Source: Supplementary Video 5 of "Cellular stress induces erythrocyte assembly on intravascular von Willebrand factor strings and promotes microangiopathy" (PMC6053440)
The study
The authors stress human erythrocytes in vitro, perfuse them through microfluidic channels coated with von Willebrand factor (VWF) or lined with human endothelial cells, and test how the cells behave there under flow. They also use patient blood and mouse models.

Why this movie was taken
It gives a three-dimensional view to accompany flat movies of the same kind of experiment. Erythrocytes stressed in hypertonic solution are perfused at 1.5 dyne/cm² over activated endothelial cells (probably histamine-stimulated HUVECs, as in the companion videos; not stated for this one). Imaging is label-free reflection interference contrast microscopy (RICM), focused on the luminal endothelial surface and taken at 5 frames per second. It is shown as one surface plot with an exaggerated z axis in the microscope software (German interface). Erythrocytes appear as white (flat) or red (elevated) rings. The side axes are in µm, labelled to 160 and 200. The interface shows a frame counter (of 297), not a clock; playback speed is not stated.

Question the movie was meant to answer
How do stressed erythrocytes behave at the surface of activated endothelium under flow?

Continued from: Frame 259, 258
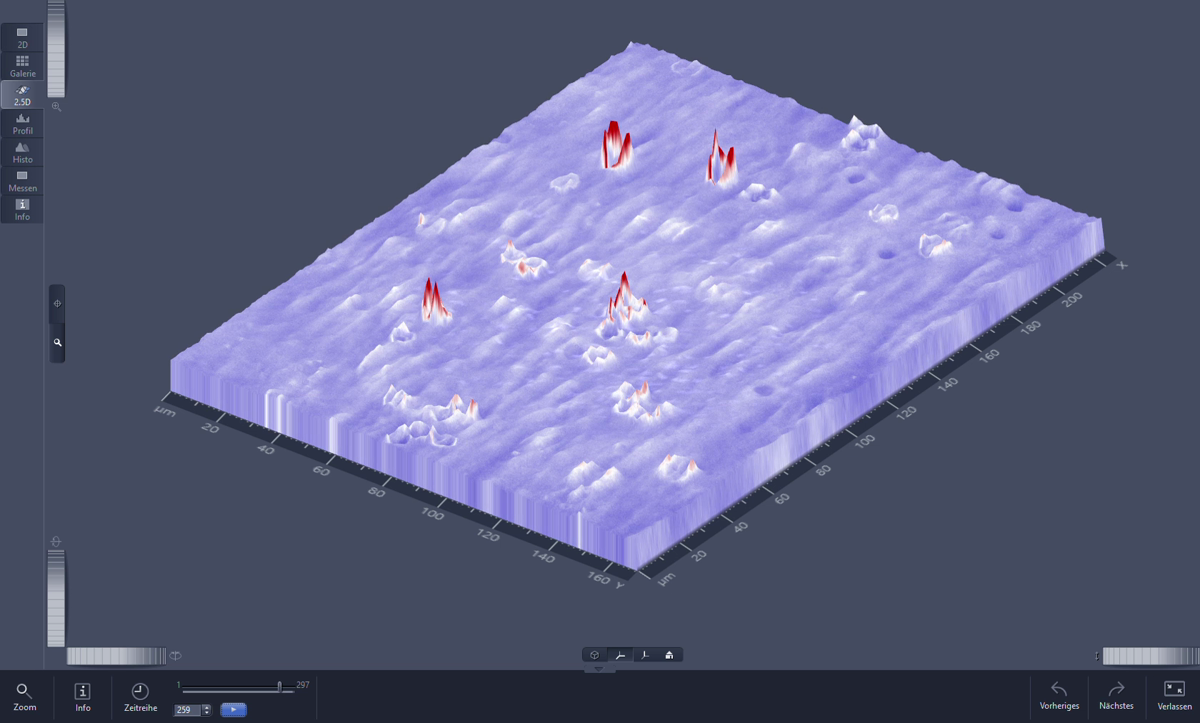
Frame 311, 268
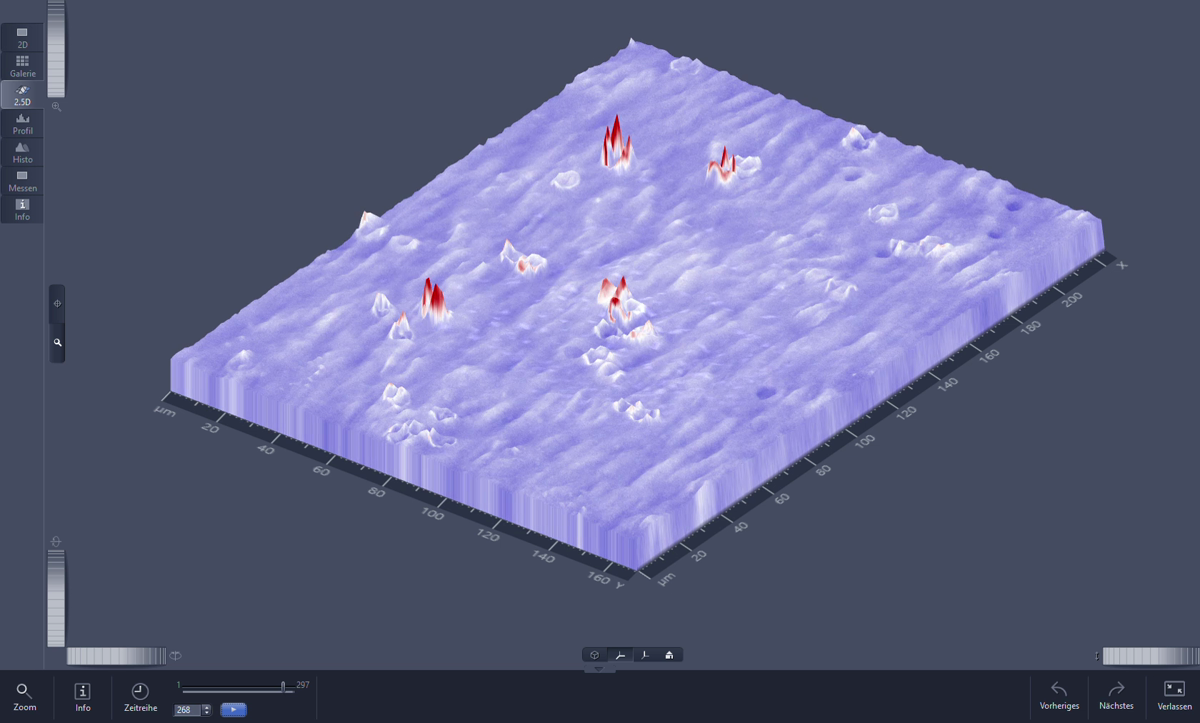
Bonds are being made and lost at the endothelium within the same two seconds. One erythrocyte may be newly captured: by about frame 260 it settles beside the held steep cell near the left edge, then keeps its place as a low ring for about 1.6 s while others pass. Adhesion to endothelium, perhaps through VWF, is plausible, but earlier cells left after similar pauses, and bound neighbours lie close by.

A low ring that had lain beside one far upstream anchor since the first frame is lost around 261, after about 10 s, just as a traveller reaches it. A steep cell then appears downstream of that site and runs at 50–60 µm/s to the mid-field core; it is either the dislodged ring or the cell that struck it. Its rim is already high before it meets the core, so the core did not tip it up. Collision may have broken the old bonds, though they could have failed by themselves.

Elsewhere, the cell stopped at the mid-field core has probably slipped off, and the one against the low rings downstream has left them in place. At the front, a cell rocks steeply and creeps only about 10 µm in 1.4 s, then abruptly flattens or detaches; these frames cannot say which. The far upstream anchors, the low pair and the core hold throughout.

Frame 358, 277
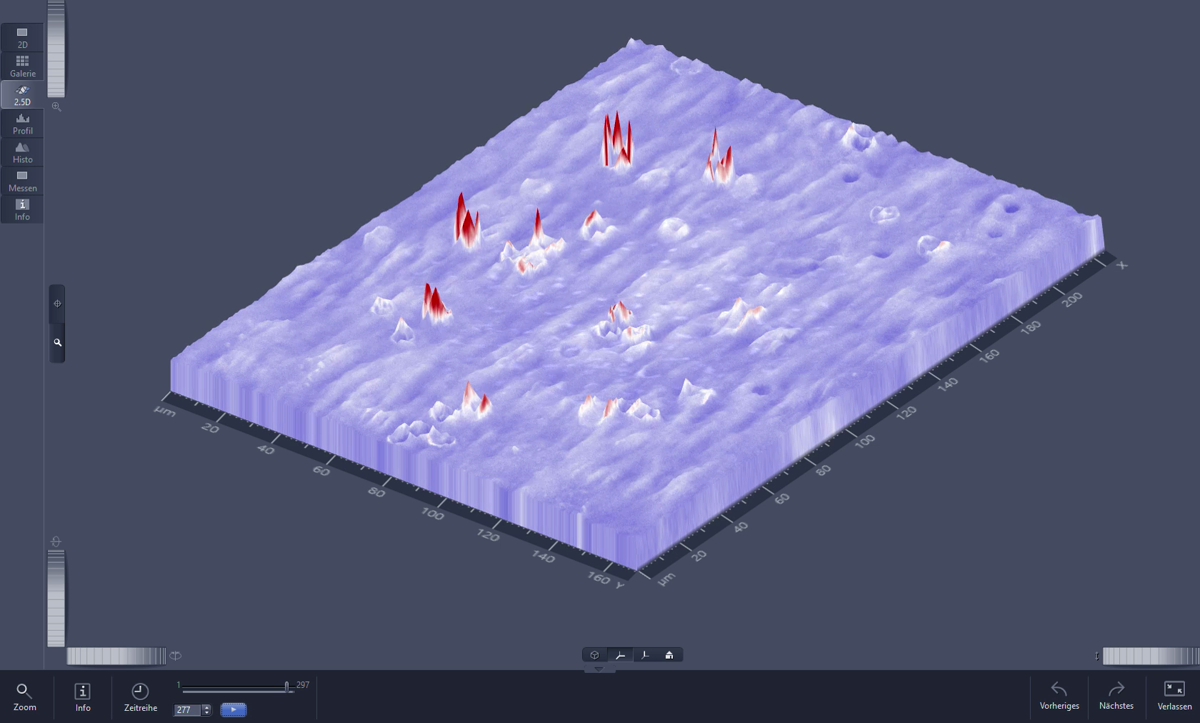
Firm adhesion turns out to be finite: within under a second three erythrocytes that had held since the first frame, for more than 12 s, are lost. The flat ring downstream of the far upstream anchor goes at 272–273 as a traveller runs into it. A low ring of the mid-field core goes at 273, shortly after a steep cell passes some 15 µm to its side. A low front ring goes at 276 as a faint traveller reaches it. Contact may therefore dislodge bound cells, although so many cells pass that coincidence is possible. Flat posture clearly does not guarantee lasting adhesion.

One cell leaving the first collision, ring or striker, soon rears steeply and slows to 10–15 µm/s with no bound cell against it, so it has probably formed new bonds with the endothelium, perhaps through VWF.

The steep traveller that met the mid-field core is delayed, works around its edge and breaks away. It advances at about 50 µm/s, slows to roughly 20 µm/s away from bound cells and runs on to the front group, rearing again there.

The low cell that settled beside the steep cell near the left edge keeps its place, about 3.4 s in all, as neighbours pass, so its bonds apparently withstand the drag. Both upstream anchors, the low pair and the rest of the core persist.

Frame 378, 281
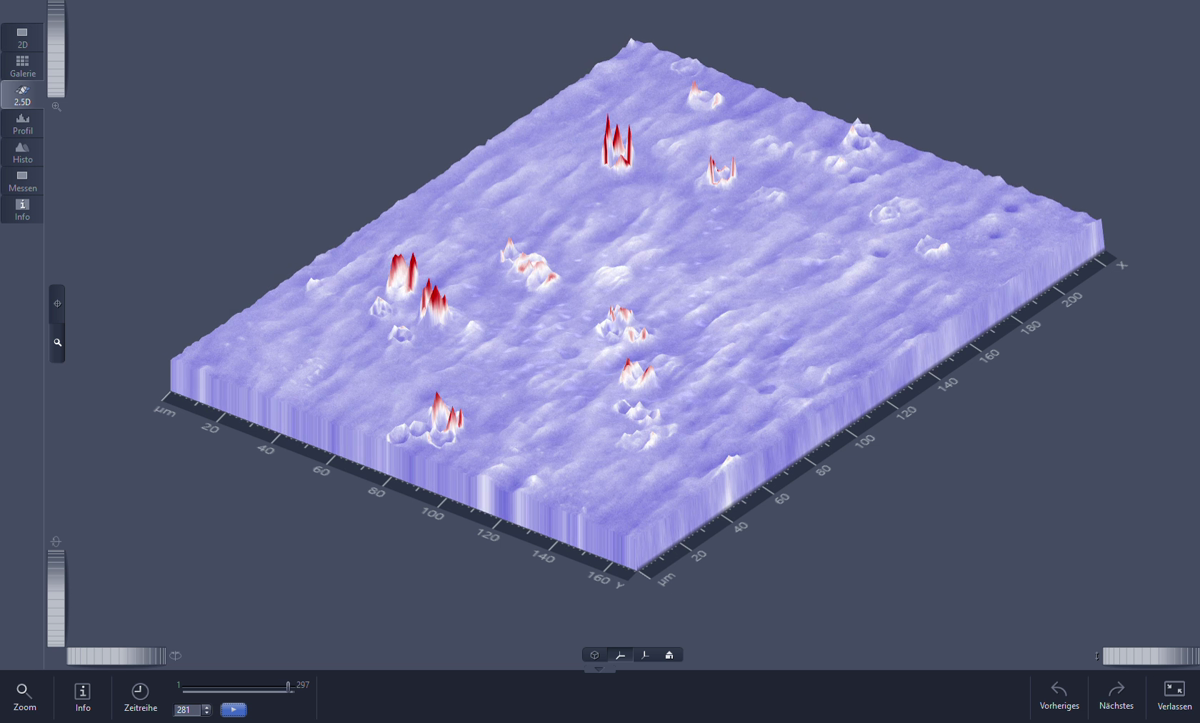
Held erythrocytes keep acting as temporary brakes in this 0.8 s, while cells on open endothelium continue at their own pace. A steep traveller at the front advances about 12 µm, then nearly stops against the low held rings there with its rim still raised. Another reaches the upstream low pair, rears, and creeps along it as it flattens. Meanwhile a cell passing beside the mid-field core, apparently without stopping, keeps moving at about 50 µm/s, so slackening flow cannot explain the other delays. Crowding and cell contact probably add to endothelial bonds, perhaps to VWF.

A flat ring and a steep traveller both average about 35–45 µm/s, so posture does not predict speed either. The steep one is the cell that had slowed on open endothelium; it has broken free again.

The recently settled low cell near the left edge still holds, about 4 s in all, even as the steep traveller draws up nearby. Both far upstream anchors stay put; one lowers its rim without slipping, suggesting changing tilt around persistent attachments.

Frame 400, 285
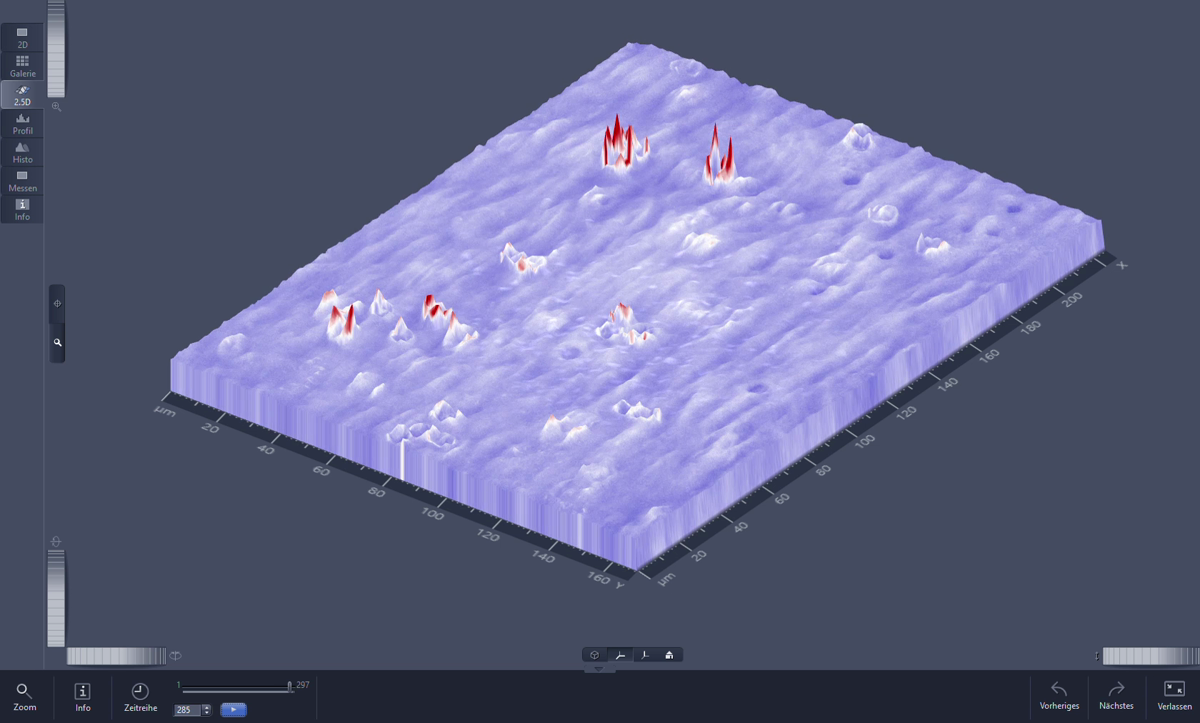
The endothelium keeps its anchored erythrocytes while nearly every passing cell it slowed moves on, so most contacts are short-lived. In 0.8 s, the traveller braked at the upstream low pair slips off, advances at roughly 50 µm/s and draws up near the steep held cell at the left edge, which does not move. Another passes the two low rings downstream of the mid-field core, flattening as it goes, and both rings survive the contact. A flat passing ring beyond them almost pauses for about 0.4 s and then goes, without becoming attached.

The steep traveller near the left edge moves past the settled low cell, which is still there afterwards, now about 5 s in all; brief crowding leaves an exchange possible. At the front group the steep rim is lost, through flattening or departure.

A new cell nearly halts beside one far upstream anchor; the other anchor rears without drifting, consistent with flexible attachments, perhaps VWF. Travellers elsewhere keep advancing in every step, so such a halt is the cell's own and not a pause in the flow. Contact thus brakes passing cells here without dislodging the held ones, which shows that collision alone does not always break their bonds.

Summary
Stressed erythrocytes meet the activated endothelium in three ways: some stay anchored, a few creep, and most pass with brief delays. The frames cover counter 211–285, about 42–57 s into the recording. Throughout, two steep upstream cells, a low pair, the mid-field core and several front cells hold against the drag. The upstream anchors rock without drifting, as expected of flexible attachments.

Travellers typically move at about 40 µm/s, often unevenly. Some slow on open endothelium (about 249, 255 and 275–278), others against bound cells (238–285), and nearly all move on. Neighbours keep advancing meanwhile, so these are not pauses in flow. One steep cell braked at the core around 217, crept along it at only 3–4 µm/s, and probably released at 250–251.

Binding turns over. A traveller stops near the left edge at 219 and another far upstream by 222; both hold to the end, about 13 s. A low cell settles near the left edge by 260 and probably stays 5 s. Against this, six cells held since the first frame are lost, at about 234, 242, 261, 272, 273 and 276, five of them as a passing cell touches them.

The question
Largely answered. Stressed erythrocytes adhere to activated endothelium at 1.5 dyne/cm²: the same anchors appear from 211 to 285, nearly 15 s. Others make transient contacts and move on, best seen at 249–258 and 277–285. Capture from the stream is seen directly at 217–222 and the captured cells then hold, while losses at 234–276 show that even long adhesion is reversible.

This movie alone does not show that stress or activation causes this. The single companion recordings point that way: unstressed cells are scarcely seen at the surface; stressed cells over unstimulated endothelium mostly pass, at roughly 75–80 µm/s; with histamine several stay and the rest move at about 30 µm/s. VWF is unlabelled here. In other work, calcium-loaded erythrocytes bind histamine-stimulated endothelium through VWF, and ADAMTS13 abolishes the binding (PMC5332109). Plot height is RICM intensity, so rolling, tilting and lifting are not cleanly separated.

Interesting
First, anchored cells rock in place, and the two upstream anchors can do so out of step. This suggests small, flexible attachments rather than broad contact. Fairly sure of the rocking, unsure of the tether. Test: label VWF during RICM, then cut it with ADAMTS13 and see whether these rocking cells release.

Second, bound cells delay passing ones, yet collisions coincide with most losses of long-held cells. Traffic may therefore limit cluster growth rather than only feed it. Sure of the coincidence, unsure of the cause, because many contacts dislodge nothing. Test: vary haematocrit at constant shear stress and compare detachment rates with and without contact.

Third, cells under the same flow range from passing to creeping to long-held, and flat rings can detach, so posture predicts binding poorly. Differences in red cell stress or endothelial patchiness are possible; the cause is a guess. Test: image calcium and phosphatidylserine in each cell alongside a VWF map, and relate both to dwell time.

